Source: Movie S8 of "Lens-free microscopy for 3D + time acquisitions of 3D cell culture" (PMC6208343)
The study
The authors built a lens-free holographic microscope that works inside an incubator, and use it to film label-free 3D cultures of RWPE-1 cells (non-cancerous human prostate epithelial line) for about eight days.

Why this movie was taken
It is a small region of interest from the second experiment, in which cells were seeded on the surface of a Matrigel drop containing 10 µm beads. No drug or genetic treatment is described. Single panel, xy-projection of a 3D reconstruction from many viewing angles. There is no cell stain: colour encodes depth only, from blue (highest) to red (deepest). Both cells and beads can appear as coloured objects; neither is labelled in the frames. Printed clock 0 to 92 h over 93 frames, so about 1 h per frame; whether 0 h is the start of the culture is not stated. Scale bar 50 µm; field about 350 µm wide.

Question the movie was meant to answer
How do individual cells and cell clusters in this region move and rearrange over several days?

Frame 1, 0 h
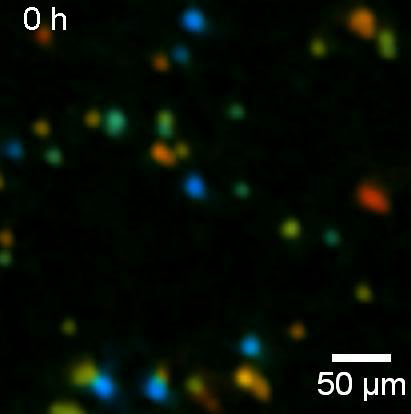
RWPE-1 cells, a non-cancerous human prostate epithelial line, have been seeded on a drop of Matrigel, a basement-membrane gel rich in laminin and collagen IV. In other work, such cells grip this matrix through integrins, crawl by actin-driven protrusion and myosin contraction, and join neighbours through E-cadherin, dividing and assembling into rounded, acinus-like clusters. Because the matrix is soft, their traction can also deform it; the embedded 10 µm beads cannot crawl, so any bead displacement would report gel deformation, drift or direct pushing by cells. The movie asks how single cells and clusters travel and rearrange over about four days.

At the printed 0 h, the population is sparse and mostly dispersed, with no large cluster or connected network. The small, round, fairly uniform objects are probably mainly beads, while the larger or elongated bodies, up to roughly 30 µm long, are more likely spread cells, doublets or small groups; shape alone cannot settle this without a cell stain. Objects occupy several depths, so some cells may have entered the gel or be sitting on a curved surface. Several apparent neighbours lie at different depths and overlap only in projection, so they need not be touching. The wide empty area in the lower middle leaves room to detect later migration.

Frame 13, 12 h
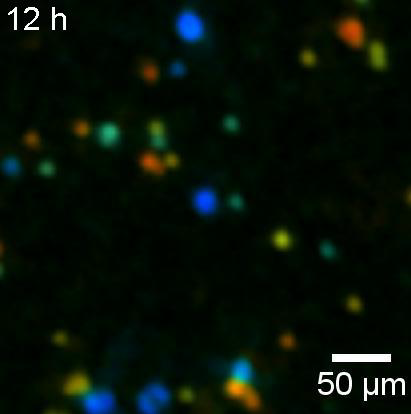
The upper-layer bodies, probably RWPE-1 cells or small groups, enlarge, and one of them crawls independently of the gel. The uppermost widens from about 16 to 24 µm and the lower-left one from about 17 to 22 µm, which fits growth, spreading or unresolved division. Nearly all objects at every depth, including the small round likely beads, shift together by about 12 µm, mostly in the first 2 h: gel settling or sample drift, not migration. Against that reference, the upper body near the centre crosses about 15 µm toward a small, probable bead at another depth, at roughly 2 µm/h, then nearly stops after about 8 h. This fits slow crawling by actin protrusion and integrin-based traction. Another upper body closes on a deeper elongated group, but their different depths leave contact unproven.

Near the lower edge, one upper body broadens and becomes notched from about 6 h, then two-lobed; division, a rearranging doublet or a reconstruction artefact could each explain it. The large, deepest body fades over about 8–10 h. Deep objects also read as progressively deeper while upper ones read shallower, as if the gel or its reconstructed depth scale were stretching, so that body has probably left the imaged depth range; death cannot be excluded.

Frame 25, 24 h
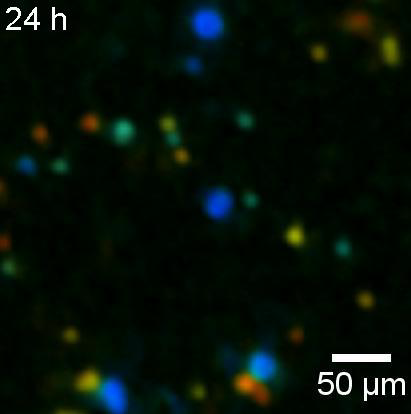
The upper bodies, probably RWPE-1 cells or small groups, mostly stay in place and keep enlarging rather than migrating. The central one broadens from about 20 to 23 µm and moves only about 4 µm relative to nearby likely beads. The one above the deep elongated group also widens, shifting about 5 µm against that layer. Cell growth, spreading or unresolved division could explain this; a change in focus could too. Its faint tapering extension, seen for several hours, may be an actin-based protrusion or a reconstruction tail.

The culture appears to be jolted at about 14 h: the frame is smeared, and between 13 and 15 h every layer steps by about 4–7 µm. Over the whole interval the likely beads keep their arrangement within each layer, but upper ones shift about 12–14 µm and deeper ones about 8–10 µm, suggesting gel shear or tilted drift, not local cell traction.

The two-lobed body is intact at 13 h and reduced to a faint remnant at 14–15 h, too little to support completed division. Its loss coincides with the jolt, so detachment is likely, though death or loss from the imaged depth remain possible. Two deep bodies fade more gradually while other deep objects read deeper, again favouring exit from the depth range.

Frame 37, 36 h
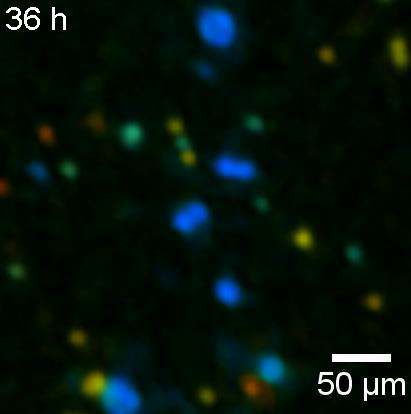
The upper bodies switch from near-stationary enlargement to separation and fast travel, confirming that they are living cells. The central one is elongated and two-lobed at 26 h and two bodies by 27 h, each about half its projected area; by 28 h they lie about 100 µm apart. The one above the deep group elongates at 25 h and is two bodies by 26 h, again each about half as large, and one moves off. No other body is nearby beforehand, so daughters of a division or doublets coming apart are likelier than arrivals.

The freed cells alternate pauses with runs, some reaching about 80 µm in 2 h, and reverse direction; likely beads share only about 6–10 µm of drift over 12 h. Rapid actin protrusion with short-lived integrin adhesion, probably along the gel surface, would suit this. The descendants then enlarge again, and by 35–36 h both central ones are two-lobed; a second division within about 10 h would be fast, so elongation or unresolved pairs remain possible.

The uppermost body and the lower-left one stay put and keep widening, the first from about 26 to 34 µm, consistent with cohesive cluster growth.

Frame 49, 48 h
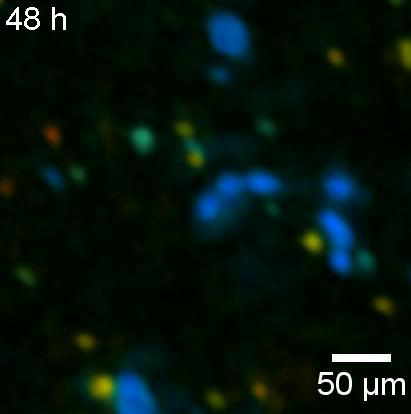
The upper-layer RWPE-1 cells now scatter and regroup as loose chains rather than compacting into one cluster. By 37–38 h the two central two-lobed bodies have resolved into four, so each probably held two cells. Dispersal of an unresolved cluster would explain this without a second rapid division, though division remains possible. These cells swap neighbours within 2 h: three line up by 40 h, four form a row by 46 h, and three form an arc by 48 h. Brief E-cadherin contacts combined with continued actin-driven crawling would fit, but junctions are not visible.

The two bodies that parted at 26 h now split almost in step. The one above the deep group enlarges, elongates at 40 h and becomes two at 41 h; one of these leaves at about 40 µm/h and exits by 43 h. The single cell higher up enlarges and becomes two-lobed at 43 h. The remaining lower cell crawls about 25 µm to it that hour, giving three bodies by 45 h. Enlargement to roughly 400 µm² followed by halving, 15–17 h after the last split, would suit sister cells dividing; no nuclei are visible to prove it.

Likely beads keep their layout despite about 8–10 µm of shared drift, so no local gel deformation is resolved. The uppermost body stays cohesive and lengthens to about 40 µm, consistent with continued cluster growth.

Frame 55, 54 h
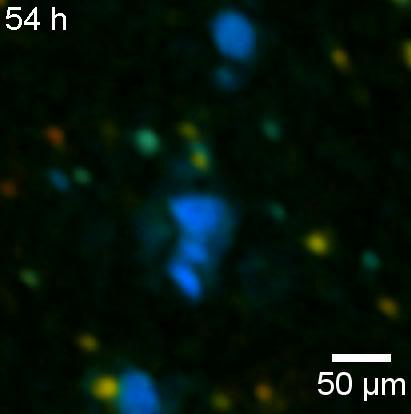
The upper-layer RWPE-1 cells now gather into one aggregate, going beyond the loose chains of the last interval. By 50–51 h the central arc lengthens into a nearly continuous chain of about 115 µm while the neighbouring trio empties, so most of those cells have probably joined it. One straggler backs away at 50 h and turns at 51 h. By 52 h it is gone from there and a separate body sits beside the chain's end, suggesting a run of roughly 65 µm in an hour, although exit from view is possible.

From 52 h the chain shortens and thickens, and by 54 h it is about 90 µm long with a wedge-shaped upper mass nearly 50 µm wide. Cells are probably sliding over one another as E-cadherin contacts spread and actomyosin tension shrinks the exposed surface, though overlap in projection could exaggerate this. Cell boundaries blur, so division cannot be scored.

Likely beads share only about 4–5 µm of drift and are not drawn inward, so the gathering needs no resolvable pull on the gel. The uppermost cluster stays put and intact.

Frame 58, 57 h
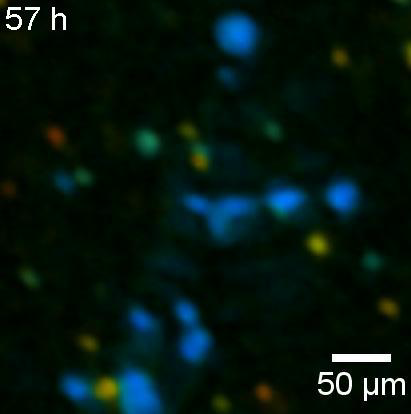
The gathered RWPE-1 cells come apart again within an hour, so the aggregate at 54 h was a transient crowding, and I overstated cadherin-driven compaction. By 55 h one cell peels off, an arm extends from the mass and two bodies sit apart below it. By 56 h most of the mass has resolved into elongated cells in two files. At 57 h two cells lead one file at roughly 30–40 µm/h, about 50 µm apart, while others move toward the lower-left cluster.

Front–rear polarity with actin protrusion probably outpulls weak junctions. Contact inhibition of locomotion could drive the dispersal, but is untested here. A three-armed group remains joined, at least in projection, so some contacts may persist.

A body also appears beyond the bead next to the lower-left cluster; it may come from the aggregate or that cluster. Likely beads barely move, even the one a passing cell overlaps. The lower-left cluster holds. The uppermost shortens from about 43 µm at 55 h to 32 µm, and its outline shrinks by nearly a third as its signal strengthens, which suits a cluster tipping its long axis out of the viewing plane better than one contracting, though neither is proven.

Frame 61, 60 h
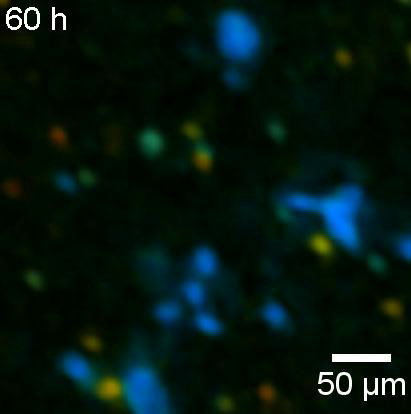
The RWPE-1 cells now sort into two neighbouring groups, one joining up and the other staying loose, so contact does not lead to lasting adhesion or to consistent separation. By 58 h the three-armed group separates into single bodies, and one leaves toward the lower cells at roughly 25 µm/h. The rest line up behind the two leaders, merge into a strip about 85 µm long by 59 h, and fold into a broader three-armed mass by 60 h. A body at the field edge may have left this mass or come from outside.

Below, five bodies persist from 59 to 60 h while swapping positions, one moving about 35 µm away. Arrival and rearrangement can account for them without division. Rapid rejoining weakens contact inhibition as the sole driver; transient adhesion competing with crawling is more likely.

Likely beads share only about 3 µm of drift. The uppermost cluster lengthens again to about 45 µm, so its earlier rounding was reversible, perhaps reflecting rotation or internal rearrangement.

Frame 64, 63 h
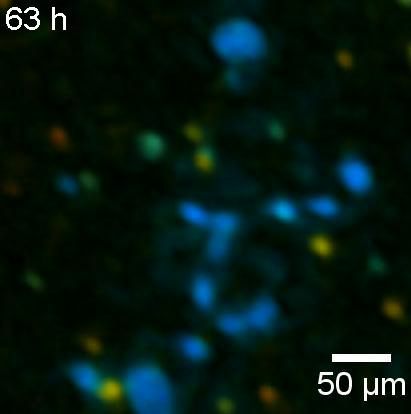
The mobile RWPE-1 cells mix again, so the two groups I described at 60 h were momentary crowding, not lasting sorting. By 61 h the three-armed mass has broken up and four bodies line up below it. At 62 h part of that line has merged into an oblong about 40 µm long, and by 63 h the cells form a loose arc around an open space. Roughly nine or ten bodies remain throughout, so rearrangement suffices without division. Short-lived adhesions that yield to actin-driven crawling still fit best, but hourly sampling leaves individual identities uncertain.

One cell overlaps a deeper likely bead without displacing it; beads share only about 2 µm of drift. Another nears the lower-left cluster but remains separate.

The uppermost cluster turns from steep to oblique, looks rounder at 62 h, then lies crosswise at 63 h, about 41 µm long, at little changed projected area. This strengthens the case for rotation, which is known in developing tubular and acinar epithelia (PMC5720821), though reshaping remains possible.

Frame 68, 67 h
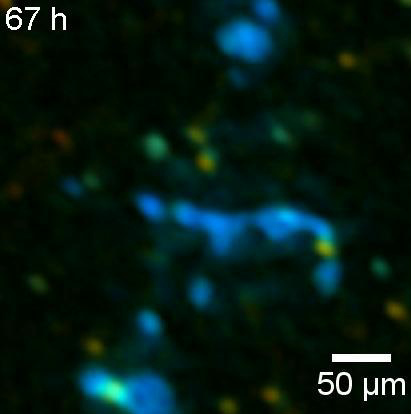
The mobile RWPE-1 cells now organise end to end, and their upper row persists throughout the interval while the lower cells keep exchanging partners. At 64 h the large right-hand body gives way to two, one joining the row; it was probably an unresolved pair, though division is possible. The lower cells form a strip about 75 µm long at 65 h, yet it is in pieces by 66 h. By 67 h the upper row is almost continuous for about 140 µm, bending at a likely bead, with another body just beyond it, perhaps a lower cell that ran 55 µm in an hour.

Contact-guided following, or a shared track of modified matrix, could maintain such a row; neither is tested. The bead shifts only with the common 3 µm drift, so no local pull is resolved.

The body beside the lower-left cluster appears joined to it across a bead from 65 h, possibly cell recruitment, although depth overlap could mimic contact. At 67 h another body has entered from the field edge and lies just short of the uppermost cluster.

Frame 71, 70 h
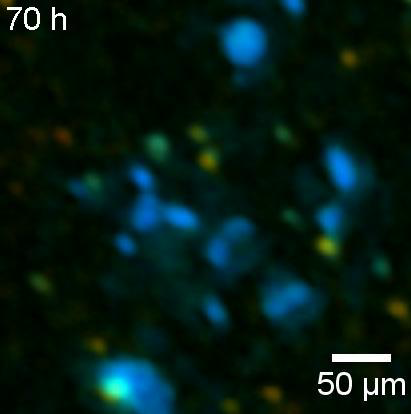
The RWPE-1 row holds end to end for about five hours and then breaks up between 69 and 70 h, so it outlasted earlier chains but was still temporary. At 68 h it is at its longest, about 190 µm, having gained cells at its left end; its right end no longer curves around the likely bead but turns away from it. By 69 h an end cell has detached and the adjoining stretch has thinned. By 70 h the cells form a left group, a central pair and two bodies on the right. Actin-driven crawling probably stretches weak contacts until they part. I overstated the row's continuity: a deeper likely bead is exposed where part of it lay.

About 10 mobile bodies are now distinguishable, versus eight at 67 h; resolution of overlapping cells or arrivals could explain this without division. A broad body below may be two cells meeting.

The lower-left cluster gradually shortens from about 78 to 66 µm as its notch fills, strengthening the case for recruitment and compaction, though the enclosed bead stays put. The visitor meets the uppermost cluster at 68 h and is off it by 69 h, leaving the cluster rounded at about 40 µm, so that contact did not last.

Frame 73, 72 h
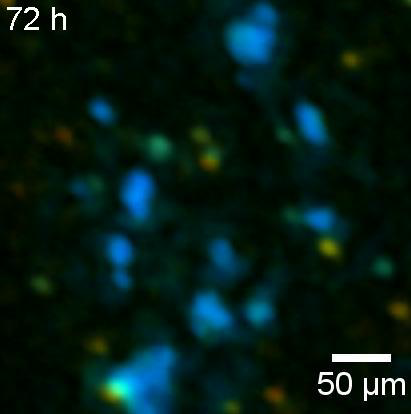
The mobile RWPE-1 cells keep dispersing from the broken row, while both stationary clusters appear to gain contacts. One cell leaves the left group and crawls outward at about 28, then 38 µm/h, and the upper right-hand cell heads toward the uppermost cluster at 15–30 µm/h. Holding course for two hours suggests persistent front–rear polarity.

Below, the broad body narrows by 71 h as four cells form a hooked chain. This supports my reading of it as two cells, one of which probably crossed about 40 µm to the hook. By 72 h the hook has collapsed into a mass 35–40 µm across, with two bodies apart; rearrangement suffices without division.

The visitor, or a similar cell, returns from the edge and abuts the uppermost cluster by 72 h, so that contact is intermittent rather than simply lost. The lower-left cluster extends an arm toward the mobile cells: cell joining, protrusion or internal turning could explain it. Its bead and the others share only about 2 µm of drift.

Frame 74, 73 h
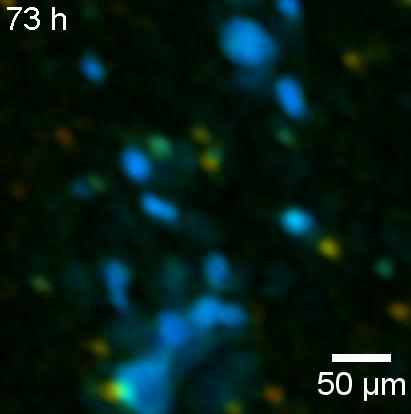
The RWPE-1 cells combine sustained outward crawling with another partner exchange. The outermost left cell holds its course for a third hour at about 37 µm/h, and the upper right-hand cell closes further on the uppermost cluster at about 28 µm/h, strengthening the case for persistent front–rear polarity. The long left-hand body, about 45 µm at 72 h, gives way to two bodies some 40 µm apart. They were probably an overlapping pair pulling apart, though division is possible.

Below, the compact mass opens into a chain of three bodies reaching toward the lower-left cluster. Two cells in the mass plus the right-hand neighbour could supply all three. Alternatively, the cluster's arm, now shorter, released one, which would make recruitment reversible.

The visitor separates from the uppermost cluster by about 20 µm, so its contact was again brief, and the cluster becomes a smooth oval. Likely beads stay essentially still, even as one cell leaves a neighbouring bead and overlaps another, giving no sign of local gel pulling.

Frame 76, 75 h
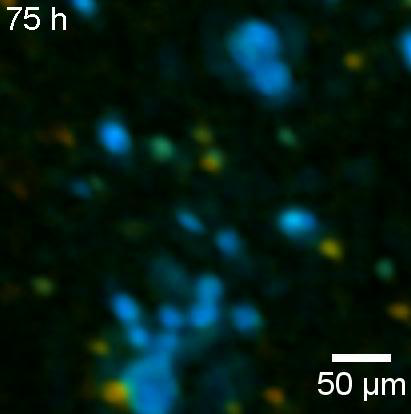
The mobile RWPE-1 cells keep separating, while one joins the uppermost cluster. The cell approaching that cluster slows from about 28 to 10–13 µm/h, touches it by 74 h, and becomes a broad lobe against it by 75 h. Slowing and broadening at contact fit adhesion, probably through E-cadherin, though earlier visits proved brief.

Centrally, one elongated body stretches to about 60 µm with a thin waist at 74 h, then gives way to two bodies nearly 40 µm apart. No rounding precedes this, so crawling cells pulling apart seem likelier than mitosis, but hourly frames could miss it. Its former partner crawls the opposite way at about 15 µm/h, and the outermost cell reaches the field edge, still heading outward.

Below, the chain of three breaks up and its middle cell pairs with the one above. The long left body becomes two beside the lower-left cluster's renewed arm. Splitting of overlapping pairs or release from the cluster could explain the extra bodies; division remains possible. Likely beads barely move.

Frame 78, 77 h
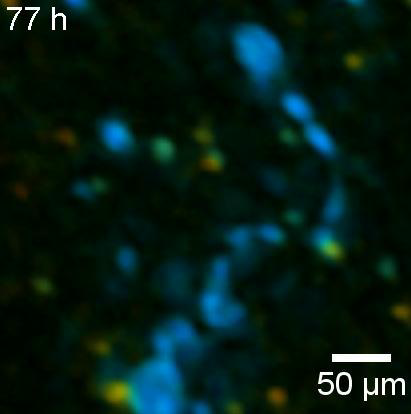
The RWPE-1 cells at the uppermost cluster detach again, so the adhesion I proposed at 75 h was short-lived. The broad lobe draws out into a tapering arm by 76 h. By 77 h two bodies about 30 µm long travel away in single file, roughly 25 µm/h, leaving the cluster as a smooth teardrop. They retrace, in reverse, almost the same line by which a cell approached at 71–73 h, so a guiding feature of the matrix is likely: perhaps deposited or remodelled matrix, as MDCK cells leave fibronectin and laminin footprints that direct later movement (PMC8257581). The lobe probably held two cells, perhaps including an earlier visitor; division cannot be excluded. Below them, two bodies stand where there was one at 76 h, extending a broken line down to a likely bead; arrival or an overlapping pair parting would explain it.

The lower cells merge into a bent strip of roughly 95 µm at 76 h, which splits by 77 h into a hooked group and two bodies abutting the lower-left cluster. The cluster's arm is lost and then restored, supporting reversible recruitment. One left-hand cell crawls away steadily at about 20 µm/h. Likely beads share only about 2 µm of drift, even where a cell overlaps one.

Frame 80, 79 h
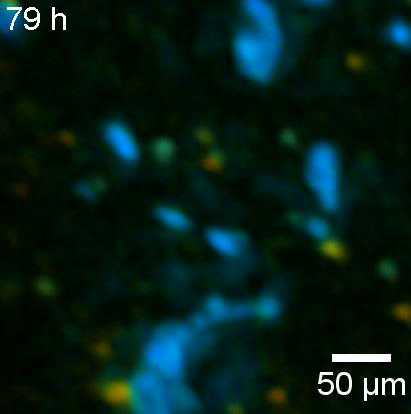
The RWPE-1 cells regroup again, this time joining both stationary clusters through their neighbours. Near the lower-left cluster, the hooked group and the two abutting bodies merge by 78 h into a curved strip, with one body just beyond its tip. By 79 h that body appears joined, making an arc of about 120 µm, while its base thickens against the cluster. This fits cells crawling inward along existing contacts, though such links have proved reversible.

The pair travelling in file becomes one body about 70 µm long at 78 h, then shortens to about 55 µm and broadens. Overlap or growing contact, perhaps helped by actomyosin contraction, could explain this. A body entering from the field edge meets the uppermost cluster by 79 h, forming a notched, elongated mass that looks like attachment rather than internal growth.

Centrally, two elongated cells slow after the first hour, moving only about 5–10 µm in the next. Likely beads shift by only 1–2 µm, even where a cell seems to overlap one at 78 h.

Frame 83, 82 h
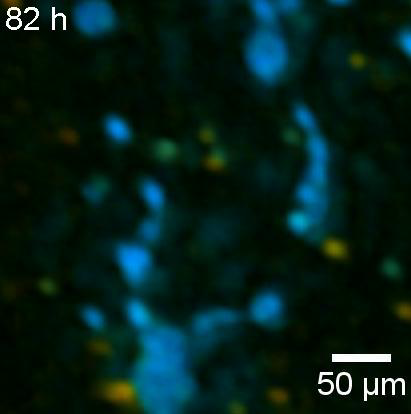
The RWPE-1 cells trade one set of connections for another, so the right-hand arc at the lower-left cluster proves temporary. By 81 h it has pulled away as two bodies joined by a thin neck; its outer body is rounded by 82 h. Meanwhile the cluster puts out an arm at 80 h, replaced by a file of cells at 81 h that partly gathers into a wedge by 82 h. Cells released from the cluster or central cells running about 60 µm in an hour could supply it.

The right-hand mass draws out into a chain of about 110 µm between 81 and 82 h, so its shortening at 79 h was probably overlap rather than lasting contraction. At the uppermost cluster, the attached body withdraws to a narrow neck.

Near the upper-left edge, a round body about 35 µm wide travels inward at roughly 22–27 µm/h for three hours. Its size suggests a cohesive cluster, moving by coordinated crawling or rolling; beads share only about 3 µm of drift.

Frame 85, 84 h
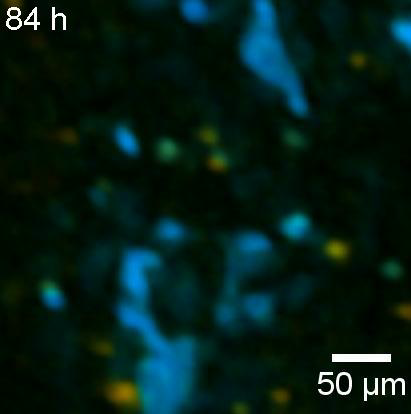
The RWPE-1 cells of the right-hand chain move to the uppermost cluster. By 83 h most of the chain forms a thin tail on it, leaving two bodies near the likely bead. By 84 h the tail tip has drawn back about 37 µm and the cluster has become a broad teardrop. Following along existing contacts, perhaps helped by actomyosin contraction, could gather them, though earlier joinings reversed.

Of the two left behind, one probably crawls about 28 µm toward the lower right-hand cells, which merge at 83 h and then part around a faint strand. The slightly deeper one hardly moves.

At the lower-left cluster, the wedge and its neighbours fuse into an arm about 85 µm long by 83 h. It kinks but stays attached, while a trailing cell slows from about 27 to 10 µm/h nearby, suggesting partial recruitment.

The round travelling body probably leaves the field. A leftward cell reaches a likely bead at about 20 µm/h without displacing it.

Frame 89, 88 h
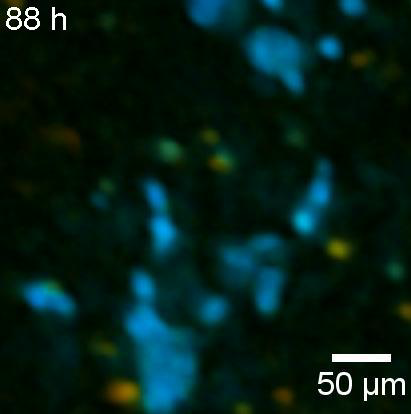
The RWPE-1 cells dismantle the long arm of the lower-left cluster, so its attachment at 84 h was again temporary. By 85 h its outer part is a compact round body about 30 µm across, and by 86 h a pair lies beyond the cluster. Mitotic rounding followed by division is possible, but released or arriving cells could equally form the pair, since identities are lost within that hour. The remaining arm shortens and thickens into the cluster's top by 87 h, suggesting some cells are retained.

The upper-left cell crawls toward the others at about 20 µm/h, then slows as it joins a two-cell file. On the right, a strip of about 110 µm forms at 87 h and parts by 88 h, leaving a short file at the slightly deeper body.

The uppermost cluster absorbs its tail by 85 h, then regains a lobe by 87 h; a cell appears beside it at 86 h and separates. Likely beads move only about 2 µm, even under the left-hand pair.

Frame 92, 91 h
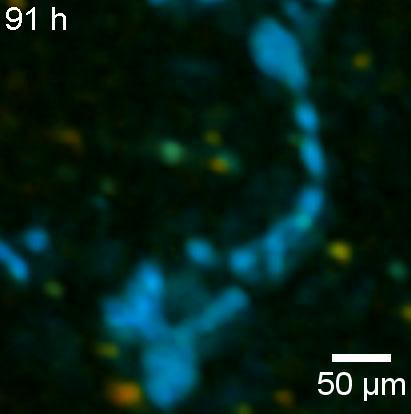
The mobile RWPE-1 cells line up into a chain that nearly bridges the two stationary clusters, which no earlier row did. At 89 h the right-hand file and lower cells are separate. By 90 h the lower cells form a file leading to the slightly deeper body, and by 91 h a broken chain of about 175 µm, close to the length of the 68 h row, reaches toward the uppermost cluster. That cluster's lobe has probably detached as a cell, moving about 20 µm to narrow the last gap. The upper part of the chain lies within about 25 µm, relative to upper-layer beads, of the lines that cells and chains followed at 71–77 h and 82–83 h, so a shared matrix track or contact-guided following could align them; gaps remain, so it is not a continuous cord.

At the lower-left cluster, the two-cell file joins the top arm by 89 h, but its outer part separates by 90 h. The remaining cells thicken the cluster's top, while a new 60 µm arm appears by 91 h toward the chain, perhaps supplied by its lower end.

The left-hand pair compacts beside its bead, crawls outward at about 20 µm/h and separates into two. Likely beads shift only about 1–3 µm, so no gel pulling is resolved.

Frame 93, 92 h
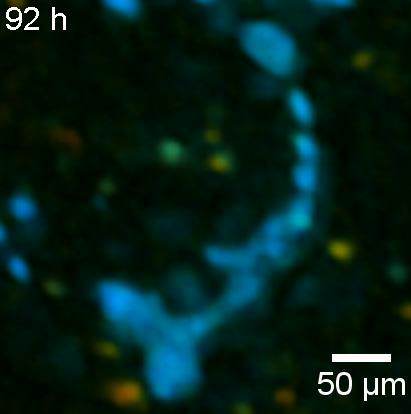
The RWPE-1 cells link the long chain to the lower-left cluster at its lower end, so at the last time point a branched, nearly complete line of about 240 µm runs between the two stationary clusters. The cluster's arm meets the chain in projection, and the lone cell between them probably becomes the short side branch. The cells farther along keep their order and shift about 8–20 µm toward the uppermost cluster, as contact-guided following would predict. That cluster shortens from about 70 to 58 µm and its tip draws back, so a gap of roughly 10 µm persists.

The lower-left cluster's two top lobes become one broad arm, probably by cells sliding together. One left-hand cell crawls about 30 µm, while its elongated partner appears as two bodies: separation or arrival is as plausible as division.

Likely beads move only about 2 µm, even the one within the chain. Crawling with reversible contacts therefore explains most of the movie, and whether this bridge would have lasted is unknown.

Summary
RWPE-1 cells on Matrigel behave as crawlers that make and break contacts around two persistent clusters. Actin protrusion and integrin traction probably drive the crawling and E-cadherin the brief adhesion; neither is labelled. During the first 24 h, upper-layer cells mostly stay put and widen, apart from one slow move of about 15 µm by 12 h, while several deep bodies fade, probably leaving the imaged depth. From 25 to 28 h, enlarged bodies become pairs of half-sized ones that run up to about 80 µm in 2 h; by 37–38 h the central body has become four, which probably corresponds to the four-cell cluster whose dissociation the supplement describes. The cells form chains by 46–51 h, crowd together at 54 h and scatter by 57 h. A row reaches about 190 µm at 68 h and breaks by 70 h. From 65 h, cells repeatedly join and leave both clusters, and from 70 h they keep reusing a few narrow routes. At 92 h a branched line of about 240 µm nearly links the clusters. Likely beads mostly share layer-wide drift, so cell movement is real migration. The uppermost cluster grows from about 17 to 40 µm before any visitor reaches it, so division probably contributes cells, but it is never resolved.

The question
The movie answers this partly. It clearly shows that single cells move in pauses and runs, often 20–40 µm/h, follow one another and turn back (26–36 h and 70–77 h). Groups form and dissolve within hours (50–57 h, 64–70 h, 79–82 h), while two larger clusters stay roughly in place and change shape as cells join or leave (65–92 h). The final frames show chains along previously used routes nearly joining those clusters (91–92 h). It does not settle individual identities, division or true contact, because hourly sampling, projection and the lack of a cell stain hide them. One field also cannot show how typical this is, or whether the last bridge endures.

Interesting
1. Motility rises abruptly around 26 h, as bodies of roughly 400–500 µm² become two halves. The descendants of one such split enlarge again and split at 41 and 43 h, nearly in step, as sister cells dividing would. The sizes and times are clear; division and its link to motility are guesses. Test with a nuclear reporter, minute-scale imaging and division or MMP inhibitors.

2. Cells repeatedly align end to end, in chains of about 115 (51 h), 190 (68 h), 175 (91 h) and 240 µm (92 h), and from 70 h their routes overlap, relative to the beads, about twice as much as displaced copies of those routes would. Single beads depart from their layer by no more than about 3.5 µm in any 6 h after 24 h. Footprints of deposited fibronectin and laminin, which guide MDCK cells (PMC8257581), or contact-guided following could explain this better than large gel pulling, though surface deformation may be missed; in the same experiment the supplement reports gel deformation by a cell aggregate, filmed at 119–159 h. I am confident of the alignment and reuse, not of the cause. Test with traction microscopy, labelled laminin and E-cadherin blocking.

3. Large clusters persist while peripheral contacts reverse (65–92 h), suggesting stronger cohesion or polarity inside. Confidence is moderate, as overlap can mimic contact. Test with mosaic labels and E-cadherin and laminin-receptor imaging; these would also check the possible cluster rotation at 55–63 h.

